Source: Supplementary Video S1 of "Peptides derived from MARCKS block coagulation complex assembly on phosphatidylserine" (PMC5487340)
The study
The authors test whether small peptides that bind phosphatidylserine, a lipid exposed on activated platelets, affect coagulation. One of their tests is a microfluidic assay using whole human blood.

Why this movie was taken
It is the vehicle control, with no peptide added, for comparison with peptide-treated blood. Citrated blood from healthy volunteers was labelled, recalcified just before the run and pulled through a channel (100 µm high, 500 µm wide) across a patterned strip of type I fibrillar collagen on glass, at a wall shear rate of 100 per second. Blue: platelets (Pacific Blue anti-CD41 antibody). Red: fibrin(ogen), from added Alexa Fluor 647 fibrinogen; the label does not by itself separate fibrinogen from fibrin. Single two-colour view, epifluorescence, 40× objective. The movie covers 10 min in 179 frames (about 3.4 s per frame if evenly spaced); no clock is printed. Scale bar 50 µm. The flow direction in the image is not stated.

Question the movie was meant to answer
In untreated flowing blood, how do the platelet and fibrin(ogen) signals on the collagen surface behave over time, and where is each found?

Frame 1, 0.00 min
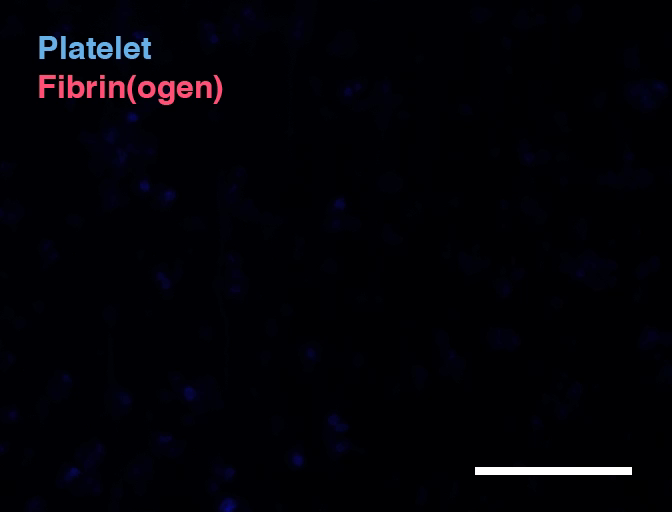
This is a model of a wound in a vessel wall: recalcified human blood flows over fibrillar collagen at a low, vein-like shear rate. From other work, platelets attach to collagen through GPVI, integrin α2β1 and, via von Willebrand factor, GPIb. Once activated, they release ADP and thromboxane to recruit more platelets, and αIIbβ3 (its αIIb chain is CD41) binds fibrinogen to bridge neighbours. Strongly stimulated platelets also expose phosphatidylserine, on which clotting factor complexes assemble and generate thrombin, which turns fibrinogen into fibrin. The peptides under study target that lipid; this vehicle run shows how platelets and fibrin(ogen) behave with it unblocked.

The surface is at the earliest stage of platelet deposition. CD41 marks sparse, dim spots a few micrometres across, the size of single platelets, plus a few loose groups up to about 20 µm wide, with most of the collagen still bare. Whether each platelet is firmly attached or only passing cannot be told from one frame; a few faint, parallel streaks may be platelets blurred by flow. No fibrin(ogen) signal is visible, so neither bound fibrinogen nor fibrin has accumulated detectably, although labelled fibrinogen is present in the blood.

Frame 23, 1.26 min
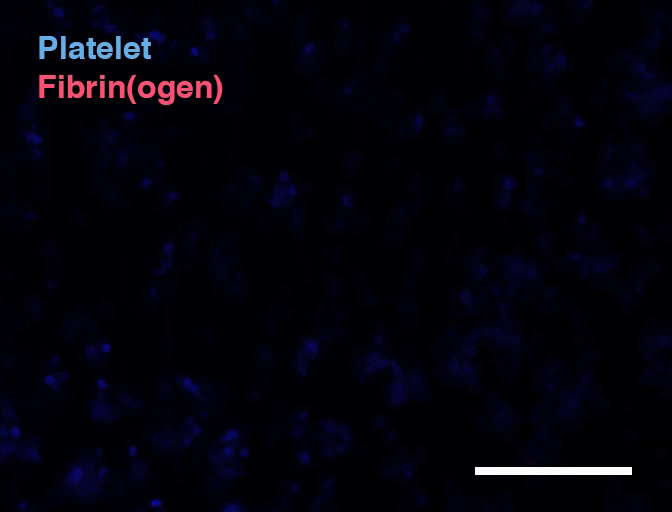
Platelets are now being captured and held on the collagen, and the first ones are becoming sites where more collect. Several platelets present at the start are still in nearly the same place, which settles the earlier doubt: at least these are firmly attached, not passing. CD41-positive spots have become more numerous across the field, both on bare collagen and beside earlier arrivals. One persistent platelet gains signal alongside it and becomes an elongated pair, while other spots have become clusters about 10–15 µm wide. This fits collagen-triggered activation, with released ADP and thromboxane probably making neighbours sticky, although chance landing on dense collagen fibres could also group them. The dim, hazy patches may be platelets spread thin, or out of focus.

Fibrin(ogen) remains undetectable, so visible platelet deposition comes first. Fibrinogen bridges between platelets may already exist below detection; thrombin has not yet produced a visible fibrin deposit.

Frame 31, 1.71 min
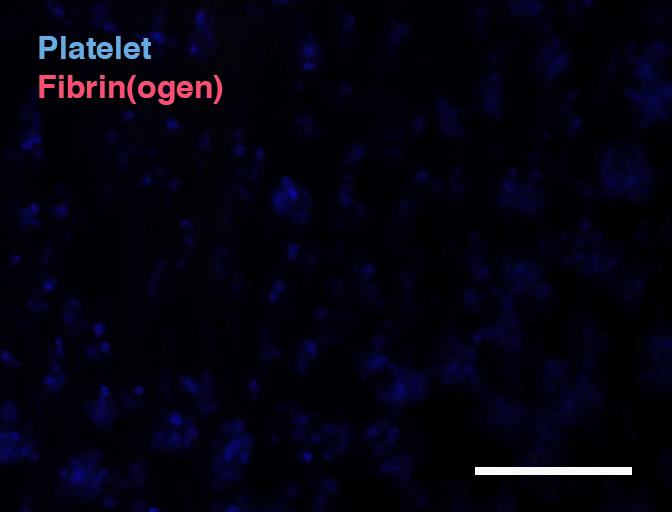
Platelet recruitment is now building small aggregates as well as seeding new sites. In the middle of the field, a loose group has filled in to a compact cluster about 12 by 15 µm with stronger CD41 signal. Elsewhere single platelets land beside attached ones and stay, as with one that joined a pair and another that brightened a nearby group. Growth next to existing platelets supports αIIbβ3–fibrinogen bridging, probably reinforced by ADP and thromboxane, though local collagen density could still contribute. The image content refreshes in coarse steps, so arrivals that look simultaneous need not be a burst.

Not all attachment is stable: a short chain of platelets on sparsely covered collagen changed shape and then lost its brighter members, probably because weakly held cells shifted or were washed off.

Fibrin(ogen) shows no convincing deposit. A barely visible speck and slight haze could be its first trace, but are too faint to separate from background or from labelled fibrinogen in the blood.

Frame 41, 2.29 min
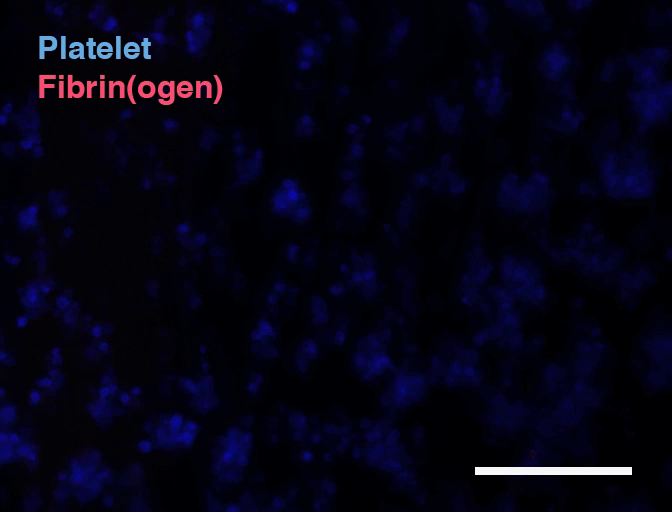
Platelet aggregates are now growing mainly by adding cells to platelets already held on the collagen. Scattered platelets in the sparsely covered area are joined by newcomers, forming a broken chain about 25 µm long that ends in a small cluster. Below it, a loose group fills in and gains CD41 signal, and a platelet that lands at its edge is still there at the end. Large dark gaps persist, so capture remains patchy, as expected if activated platelets recruit others through αIIbβ3 and released ADP and thromboxane. The chain could equally follow a collagen fibre, which is unlabelled here.

Growth is still a balance of gain and loss: a faint, elongated platelet group in the bare area has largely disappeared by the end, probably detached or rearranged.

The tiny fibrin(ogen) speck persists in almost the same place among dim platelets, so a passing particle is less likely. It does not clearly grow, and could be bound fibrinogen, early fibrin or debris; no fibrin network is visible.

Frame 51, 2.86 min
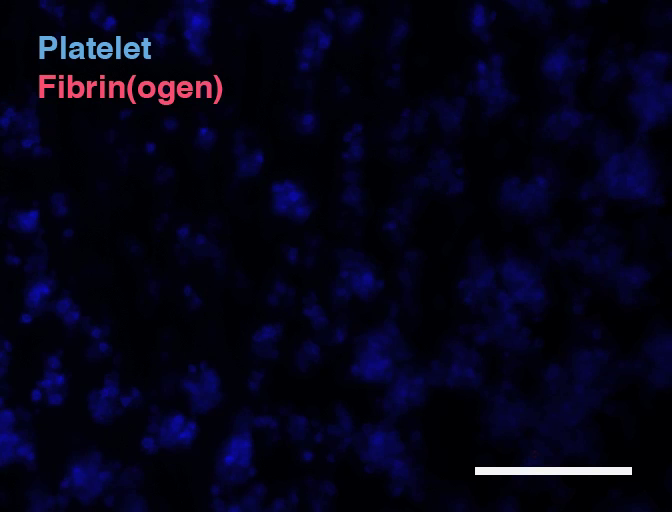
Platelet aggregates are now both enlarging and consolidating. In the middle of the field, one cluster widens from roughly 12 to 16 µm, and a loose group beside it fills into a mass of similar width. A third, irregular group becomes a rounder, more solid cluster about 12 µm across. Recruitment explains the added CD41 signal; the rounding may also reflect αIIbβ3–fibrinogen contacts tightening and actomyosin contraction beginning, though new cells filling gaps would look similar.

Growth is uneven. The bright compact cluster built earlier barely enlarges, while single platelets newly appear on sparsely covered collagen, so seeding continues. A few groups farther away lengthen along a shared axis, probably following flow or collagen fibres. One small group becomes more compact and loses part of its dim margin, so rearrangement or loss continues too.

The faint fibrin(ogen) speck stays in place without growing, and the enlarging aggregates carry no visible fibrin(ogen). Platelet accumulation is therefore still well ahead of any detectable fibrin formation.

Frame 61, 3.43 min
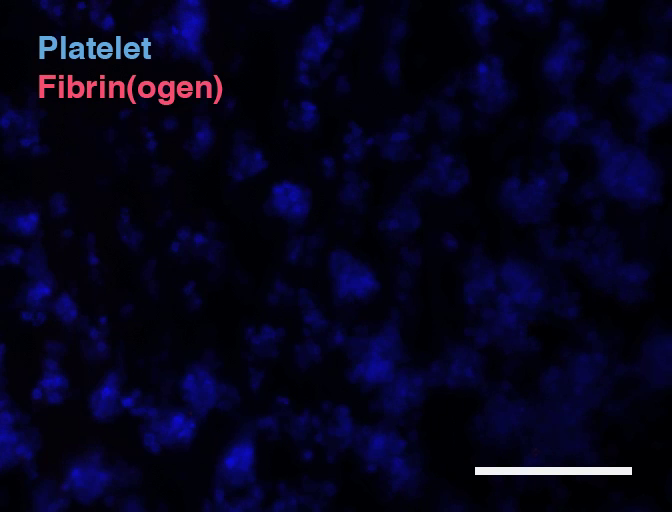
Platelet aggregates are now filling in and starting to connect. In the middle of the field, a cluster whose separate platelets were still visible becomes a solid, roughly triangular mass about 15 µm across. This fits continued recruitment with αIIbβ3–fibrinogen contacts closing the gaps, perhaps helped by contraction. On the sparsely covered side, platelets held between two neighbouring clusters partly bridge them, and a small group of platelets gathers on nearly bare collagen and stays. The older compact cluster again hardly widens, so growth depends on local conditions rather than age alone. A column of single platelets loses definition in its lower part, suggesting loss or rearrangement of weakly held cells.

A second, very faint fibrin(ogen) speck appears about midway through the interval at the edge of a bright platelet aggregate and remains there. Its position hints at fibrinogen binding to activated platelets or early fibrin formation, but debris remains possible. The first speck has not grown, and no fibres are visible.

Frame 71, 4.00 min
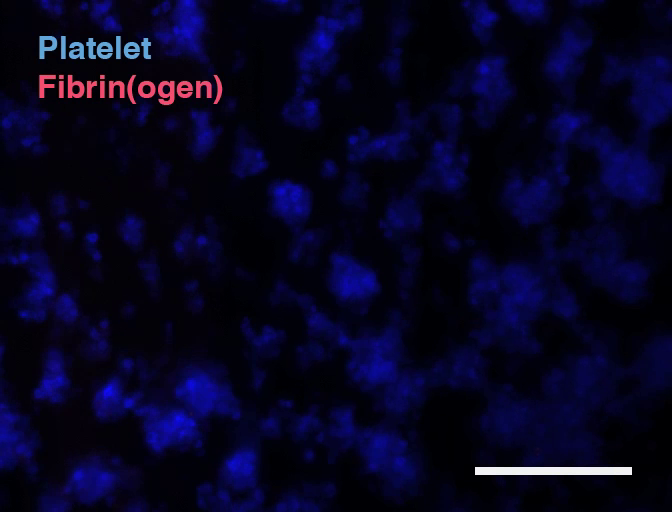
Neighbouring platelet aggregates are now growing into each other. On the sparsely covered side, one cluster spreads from about 12 to 20 µm wide, first as a dim, loose margin of platelets and then with stronger CD41 signal. By the end it abuts the aggregate beside it. That order suggests newcomers are caught at the edge and then packed in, through further recruitment or αIIbβ3-mediated tightening, although a change in focus could also sharpen the mass. Nearby, scattered platelets fill in to form a nearly continuous column, and the triangular aggregate becomes rounder. The older compact cluster stays about the same width. Single platelets also settle on almost bare collagen and remain, so seeding continues.

Fibrin(ogen) still forms no fibres, and the specks do not clearly grow. A very faint haze around the merging aggregates at the end could be early accumulation there, but background is equally possible until it persists.

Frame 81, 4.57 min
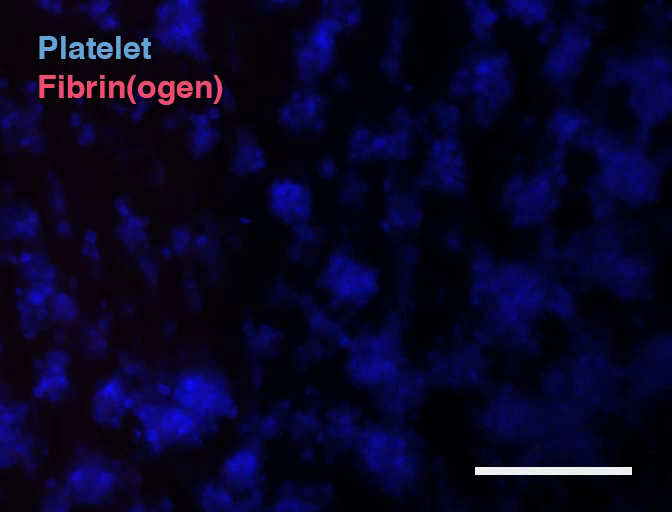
Neighbouring platelet aggregates have now joined into one larger thrombus. On the sparsely covered side, a platelet first lodges in the notch between the two abutting aggregates. The gap then fills with CD41 signal, and a thin bridge links them to a third, giving a nearly continuous mass about 45 µm across. The aggregates hardly shift toward each other, so gap-filling by newly captured platelets, held through αIIbβ3 and fibrinogen, explains the joining better than contraction pulling them together. Nearby, a column of platelets gains a bright member and then a loose lower margin, and an attached pair gains a third cell. The older compact cluster is still about the same width.

The faint fibrin(ogen) haze noted earlier fades mid-interval, so it was not steady accumulation. At the end, a broader, slightly stronger haze appears, mostly over nearly bare collagen rather than on the thrombus. Without fibres or persistence, it could be early surface fibrin, fibrinogen in the plasma, or background.

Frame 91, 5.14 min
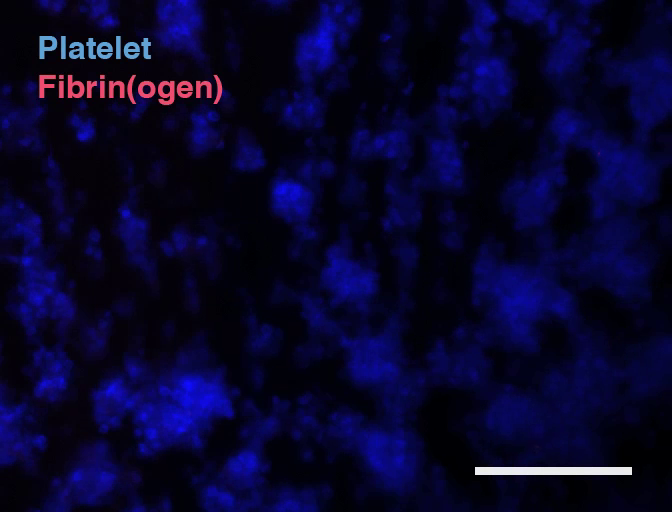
The joined thrombus is now thickening and filling in rather than spreading much farther. Individual platelets first collect as a fringe along its lower edge. Later, the dimmer area between its two largest lobes gains CD41 signal until they read as one mass, and a faint margin appears on the opposite side. The lobes keep their positions, which again favours newly captured platelets packing into the gaps, probably through αIIbβ3–fibrinogen bridges, over contraction pulling the lobes together. A slight focus change could add to the brightening. The third aggregate still joins only by a narrow bridge.

Elsewhere, single platelets settle around existing aggregates, while a small neighbouring group looks looser and dimmer and an isolated platelet disappears, so attachment remains reversible. The older compact cluster stays about the same width.

The broad fibrin(ogen) haze fades within about 20 seconds, arguing against stable surface fibrin and for background or a passing plasma signal. Only barely visible specks remain, with no fibres, so platelet growth still leads.

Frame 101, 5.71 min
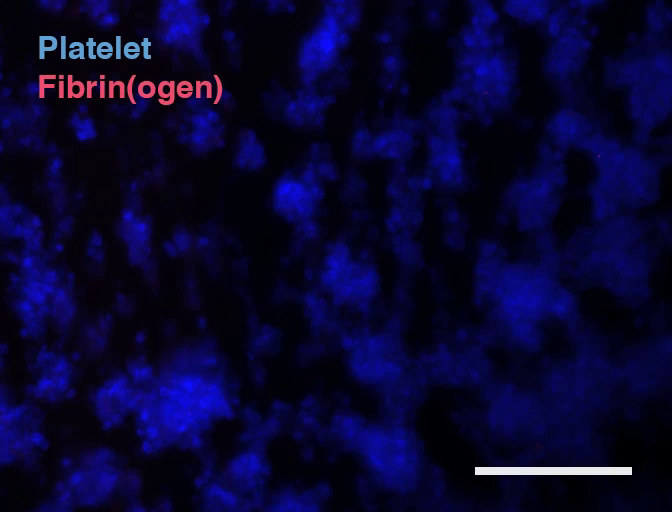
The joined thrombus is still taking in platelets, now mostly along its upper margin and in the notch between its lobes. A small group of platelets gathers in that notch and stays. The dim layer above the largest lobe extends outward and persists, probably as newly caught or out-of-focus platelets over the dense core. The narrow bridge to the third aggregate fills in, while individual platelets along the lower edge blend into the mass, consistent with tighter αIIbβ3–fibrinogen packing.

Recruitment continues elsewhere: single platelets appear on bare collagen above the thrombus, although those seen only at the end may not be attached. The older compact cluster, almost static until now, widens slightly to about 15 µm, so its surface probably still captures platelets.

A fibrin(ogen) speck at the edge of one aggregate persists and becomes slightly clearer, and another is seen within a different aggregate. These could be early fibrin or bound fibrinogen, but there are no fibres, and the large thrombus remains without a clear fibrin(ogen) deposit.

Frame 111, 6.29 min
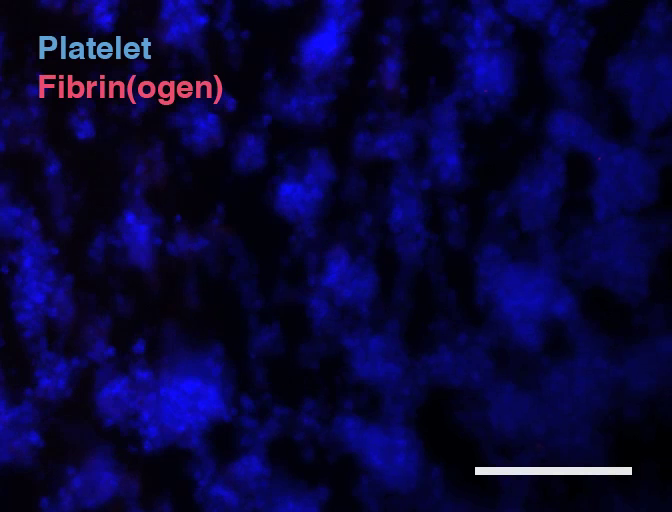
Platelet recruitment is speeding up and still enlarging established aggregates, including one that had seemed nearly finished. The older compact cluster lengthens from about 15 to 20 µm, mostly in the first half of the interval, as the dim, loose group on its upper side fills with CD41 signal. Its surface therefore still captures platelets, probably through αIIbβ3–fibrinogen bridging and released ADP. Across the field, the CD41 gain from one image to the next roughly doubles by the end. Positive feedback among activated platelets, perhaps helped by early thrombin, could explain this, although out-of-focus platelets may exaggerate it.

The joined thrombus keeps its dim upper layer while its core becomes more uniform. Platelets stack into a short column above its notch, but the column is shorter and rearranged by the end. Several platelets also gather between the thrombus and the smaller aggregate beside it, beginning a possible bridge. A lone platelet on bare collagen above the thrombus disappears, so its attachment was weak.

The two fibrin(ogen) specks stay at their aggregates. At the end, faint fibrin(ogen) signal also tints a few loose platelet groups. Fibrinogen bound to activated platelets or early fibrin could explain this, but it must persist to exclude background; no fibres are visible.

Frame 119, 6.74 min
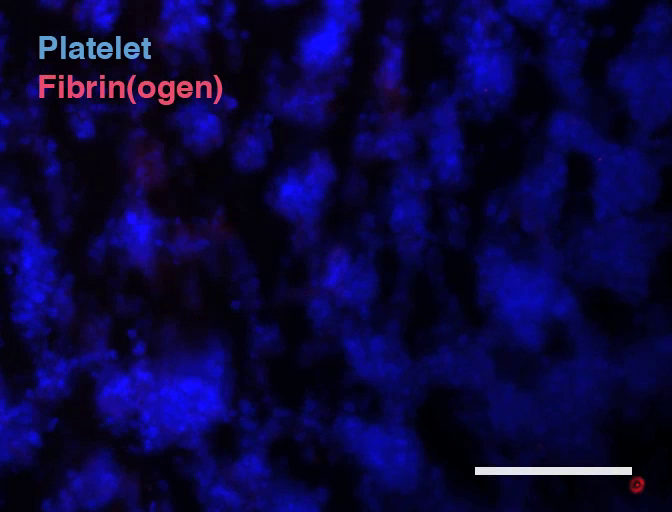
Fibrin(ogen) is now accumulating detectably at a few sites. The faint signal noted on loose platelet groups has persisted and roughly doubled, beside the aggregates above the large thrombus and along a narrow platelet column farther off. Uniform plasma background is therefore less likely. These patches lie over dim, sparse platelets, while the large, dense thrombus shows little. Phosphatidylserine-exposing platelets there may be supporting local thrombin generation, but αIIbβ3-bound fibrinogen would look similar. No fibres are resolved, so this is not yet a clear fibrin network.

A bright fibrin(ogen) ring about 5 µm across appears abruptly at the edge of the field, with no evident CD41. Its sudden arrival fits a fibrin(ogen)-coated cell, particle or debris carried in by flow better than a clot growing there. Whether it is attached cannot be judged, because the interval holds only one new image.

Platelets keep arriving: a chain about 17 µm long now extends from the small aggregate toward the thrombus, strengthening the suspected bridge. The column above the notch gains a platelet, and another holds on nearly bare collagen.

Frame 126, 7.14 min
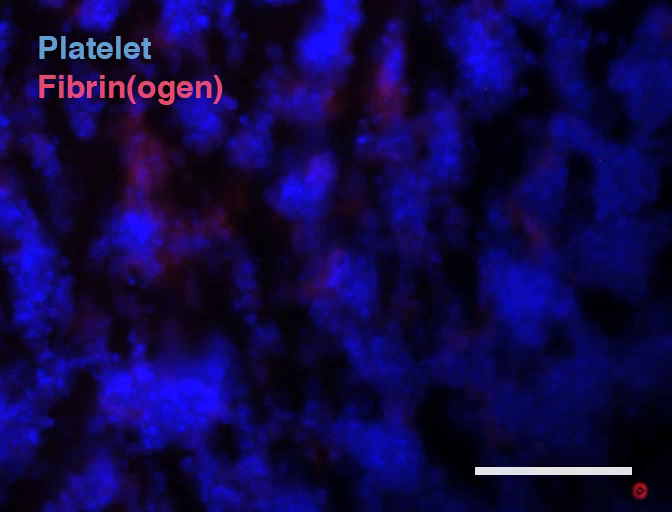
Fibrin(ogen) accumulation is now speeding up and spreading to new sites, as expected if thrombin generation has passed its lag. In other work, thrombin activates factors V, VIII and XI and so drives its own production on phosphatidylserine-exposing platelets. Here the patch above the small aggregate and the narrow platelet column strengthen about 2.5-fold over two successive images, so they are not flicker. New deposits appear beside the small aggregate, at the flank of a mid-field cluster and as a blurred streak between aggregates farther across.

Fibrin(ogen) lies mostly at aggregate margins and among loose platelets. The upper lobe of the older compact cluster is also tinted, but the large thrombus shows little. This steady growth favours early fibrin over αIIbβ3-bound fibrinogen alone, although no fibres are resolved and faint signal in the gaps could be out-of-focus light.

Platelet recruitment continues strongly alongside. Single platelets land on aggregate margins and in gaps, with almost two gained for each one lost in the last image, and the area with clear CD41 signal grows from about 43 to 52% of the field, partly through out-of-focus glow. The platelet chain toward the thrombus persists. The fibrin(ogen) ring creeps about 2 µm along the axis of the earlier flow streaks, so it is loosely held.

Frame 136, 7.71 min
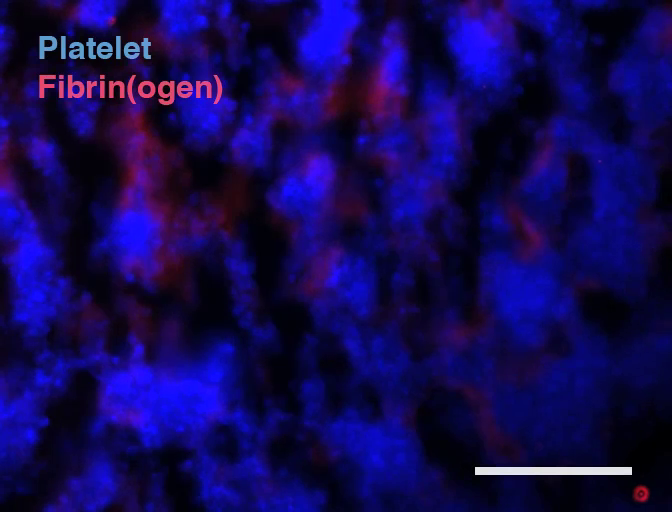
Fibrin(ogen) is now accumulating quickly, probably because thrombin is being generated faster than flow carries it away. The deposit above the small aggregate extends down its flank and strengthens, as do those between the upper aggregates. The blurred streak farther across more than doubles in signal and sharpens into a bent strand about 20 µm long. Another curved strand, nearly 30 µm long, develops along the edge of a platelet-free gap. These elongated shapes fit fibrin bundles better than fibrinogen bound evenly over platelets, though individual fibres are still unresolved.

Fibrin(ogen) still favours aggregate margins and the spaces between them, where slower flow may retain thrombin. The large thrombus has only a faint tint at its lower margin. Much of the faint haze in the gaps clears in the last image while the deposits remain, so that haze was probably background.

Platelets are still being recruited at the same time: the area with clear CD41 signal grows from about 52 to 60% of the field, partly through out-of-focus glow. Single platelets arrive well ahead of losses at first, but gains and losses are nearly balanced by the end, so net recruitment is beginning to slow as fibrin(ogen) builds.

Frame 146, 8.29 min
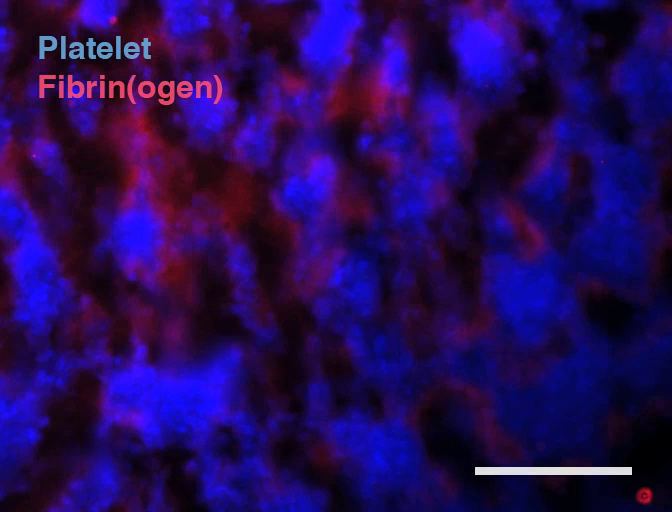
Fibrin(ogen) is now spreading from the aggregate margins into the spaces between them, and platelet exchange almost stops as it does so. The deposit beside the small aggregate extends across the neighbouring gap toward the mid-field cluster, joining patches that were separate over roughly 30 µm, and the curved strand arches over its platelet-free gap. The signal rises in both new images of the interval. By the end it averages slightly higher over bare gaps than over dense platelets, reversing the earlier pattern, as expected if thrombin now reaches fibrinogen beyond the platelets that support its generation.

Single platelets still come and go in the first new image, though fewer than before; in the second, almost none are gained or lost, and the total CD41 signal levels off. Because losses stop along with gains, a shortage of arriving platelets is not enough to explain this. Fibrin may be pinning weakly held platelets and covering adhesive surfaces, or local flow may have slowed or stopped; the movie does not report flow directly.

Some far-side gaps stay dark, so uniform plasma background cannot explain the pattern. The gap signal is still diffuse, and fibrin above the focal plane may contribute. The large thrombus's core shows little fibrin(ogen).

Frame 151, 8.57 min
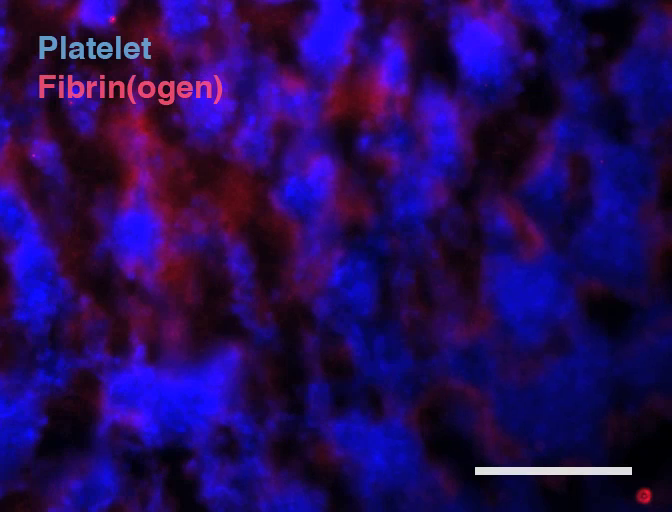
The clot shows no clear structural change over these 17 seconds: the fibrin(ogen) deposits hold the ground they have gained, and the platelets stay where they were. In the single new image of this interval, the deposit bridging the gap toward the mid-field cluster keeps its outline and strength, as do the patch between the upper aggregates, the bent strand and the arch over the platelet-free gap. Diffuse signal over some other areas falls slightly, so part of the recent rise was probably background or plasma fibrinogen, whereas the established deposits behave as anchored material, which fits fibrin. The one clear local gain is beside the upper corner of the large thrombus.

Almost no single platelets are gained or lost, so exchange with the blood remains arrested. The loosely held ring, which had crept about 4 µm since it appeared, has also stopped. Both fit fibrin holding surface material in place, but slower local flow would do the same.

The large thrombus keeps its shape and its fibrin(ogen)-poor core. Fibrin may be forming mainly outside the packed platelets, where plasma can still supply fibrinogen.

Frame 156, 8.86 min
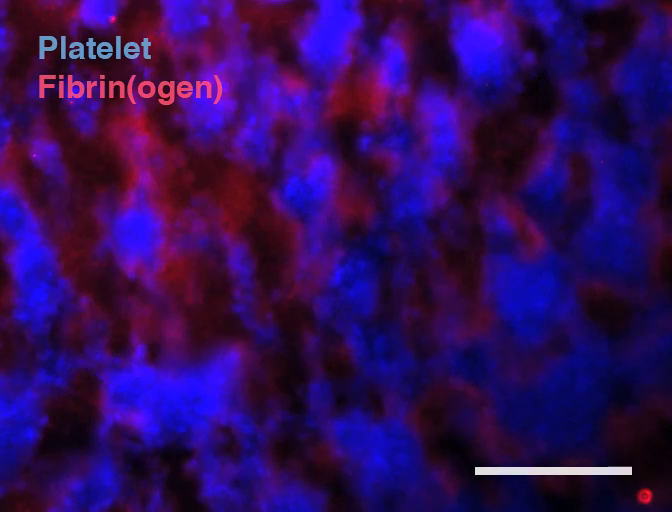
Fibrin(ogen) now rises across much of the field. The interval holds one new image, and in it deposits above and beside the small aggregate strengthen without changing outline, while gaps that were nearly dark, including the one under the arched strand, gain about as much. The largest increases are in bare spaces on the sparsely covered side and beside the upper corner of the large thrombus. This fits fibrin forming across the platelet-free spaces as thrombin spreads or new sites generate it. A rise in background or in out-of-focus fibrin(ogen) could add to so broad a change, because the dense platelet cores brighten slightly too. The far-side gaps gain least, so the rise is not uniform.

The platelet aggregates keep their positions and shapes, with almost no single platelets gained or lost, so deposition continues without recruitment. The large thrombus's core remains poor in fibrin(ogen) compared with its surroundings. The established deposits stay put, so the anchored pattern is intact, but no individual fibres are resolved.

